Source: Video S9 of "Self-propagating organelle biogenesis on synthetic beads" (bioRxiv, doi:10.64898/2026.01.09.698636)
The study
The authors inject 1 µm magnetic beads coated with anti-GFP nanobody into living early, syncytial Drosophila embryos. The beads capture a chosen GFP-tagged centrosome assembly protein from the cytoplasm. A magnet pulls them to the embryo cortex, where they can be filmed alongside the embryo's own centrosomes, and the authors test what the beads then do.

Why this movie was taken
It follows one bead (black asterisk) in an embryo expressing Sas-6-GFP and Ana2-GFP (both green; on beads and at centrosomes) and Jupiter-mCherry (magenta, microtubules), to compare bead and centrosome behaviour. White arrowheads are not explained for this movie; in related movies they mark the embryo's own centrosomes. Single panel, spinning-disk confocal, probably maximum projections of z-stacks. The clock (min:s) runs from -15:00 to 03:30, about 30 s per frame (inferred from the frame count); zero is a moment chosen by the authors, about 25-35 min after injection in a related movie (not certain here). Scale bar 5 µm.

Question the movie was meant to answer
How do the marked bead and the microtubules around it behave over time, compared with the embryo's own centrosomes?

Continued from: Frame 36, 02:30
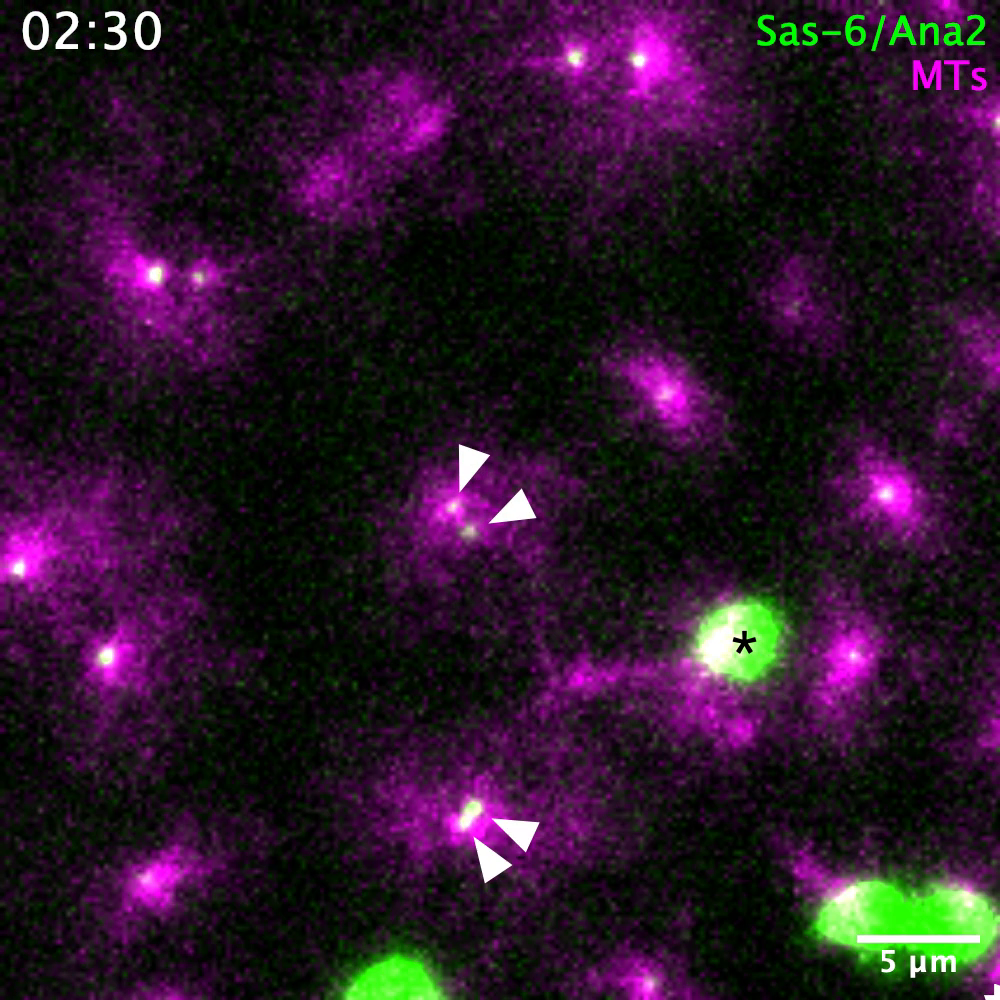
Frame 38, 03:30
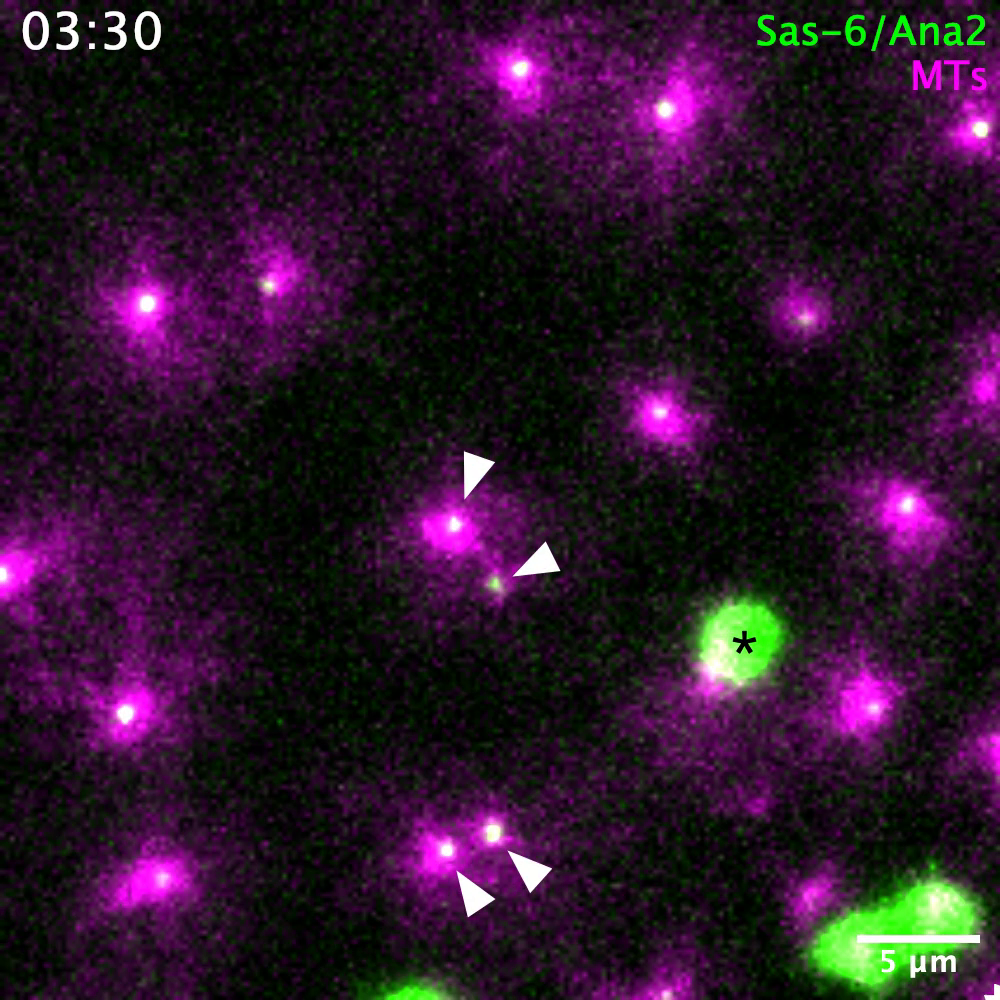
The embryo's centrosomes complete their split in early interphase, while the bead stays single with only a remnant of its microtubule activity. The last tripolar strand is gone by 03:00. The tripolar centrosomes catch up: Sas-6/Ana2 dots in the upper pair part from 1.2 to 2.9 µm, and the lower body resolves into two dots about 2 µm apart. Neighbouring pairs reach 5 to 7.5 µm. Jupiter is unequal within the upper pair, perhaps because the separated centrioles mature at different rates.

The bead's cap shrinks to one edge with a faint plume. The small focus from that plume moves from about 3.6 to 6.6 µm from the bead's centre but fades, so it is probably a weak release. A stronger focus leaves the partner.

Detached foci tighten around single Sas-6/Ana2 dots without splitting, further supporting small centriole-like structures. Thus, over this movie, the bead shares a spindle and releases organisers, but shows no centrosome-like splitting.

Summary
In this syncytial embryo, a shared cytoplasm drives centrosomes and beads on the same clock. Beads loaded with Sas-6/Ana2 organise microtubules unevenly: Jupiter gathers at discrete sites from about -13:30, and compact foci detach from about -12:00, with clearer releases from beads at -03:30 to -03:00. Foci dim around -09:30 to -08:30, recover from -08:00, dim again at -01:30 to -00:30 and recover from 00:00. The second dip coincides with spindles, so the first probably marks an earlier mitosis, about 8 min before, with nuclei out of view. Faint Sas-6/Ana2 dots appear in several foci by -04:30 to -04:00 and brighten steadily, so the foci are probably small centriole-like structures rather than shed scaffold alone. A probable endogenous centrosome pair, resolved at -06:00, separates while each member keeps a dot-centred aster.

At mitotic entry the marked bead builds its own microtubule focus facing the centrosomes (-02:30 to -02:00), then a bridge joins it to them (-01:30). The bead becomes the third pole of a tripolar spindle at -01:00, probably through its own nucleation, capture of spindle microtubules and motor focusing. The spindle is dense at 00:00, thins to a core by 01:30, and is gone by 03:00. Endogenous centrosomes split from 01:00 to 03:30; the bead stays single, retaining a small one-sided cap.

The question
The movie answers partly. It clearly shows the marked bead acting as a spindle pole: its focus forms before the connection, joins two centrosomes at -01:00 to 00:00, and the connection disappears on mitotic exit (01:30 to 03:00). Unlike the centrosomes, the bead organises microtubules from one side, probably releases foci (-03:00), and does not split when they do (01:00 to 03:30). Its earlier partings, resolved from about -10:00 and complete by -07:30, then from -05:30 to -04:00, look more like adherent beads separating. The movie does not show how much of the pole is bead-made or captured microtubules, whether the foci are true centrioles, or what happens to chromosomes. It follows one spindle-joining bead.

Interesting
1. Detached foci keep organising microtubules and gain Sas-6/Ana2, and most show a single dot by 03:30. The beads probably produce centriole-like structures that are released with little of these proteins. I am fairly confident in the release, less so in their identity: Sas-6/Ana2 particles that are not centrioles can also organise microtubules and form spindle poles (PMC7328145). The foci do not split here, but similar released foci do in a related movie, so splitting may need enough Sas-6/Ana2 or another cycle. Centriole-wall and Asterless markers, correlative electron microscopy and longer filming would test this.

2. The bead's activity is one-sided and faces the spindle at mitosis. A local patch of nucleating material, rather than the whole coat, may form the pole; in a related movie a released focus, not the bead, does so. I am fairly sure of the asymmetry, unsure of its cause. Imaging Cnn or γ-tubulin, with microtubule regrowth after cold or drug treatment, would locate nucleation.

3. The tripolar spindle hardly elongates by 01:00 while its neighbour reaches about 19 µm, and its centrosomes split later. A third attachment may restrain anaphase or delay local exit. This is tentative, from one spindle. Labelled chromosomes and laser-cutting the bead arm would test it.

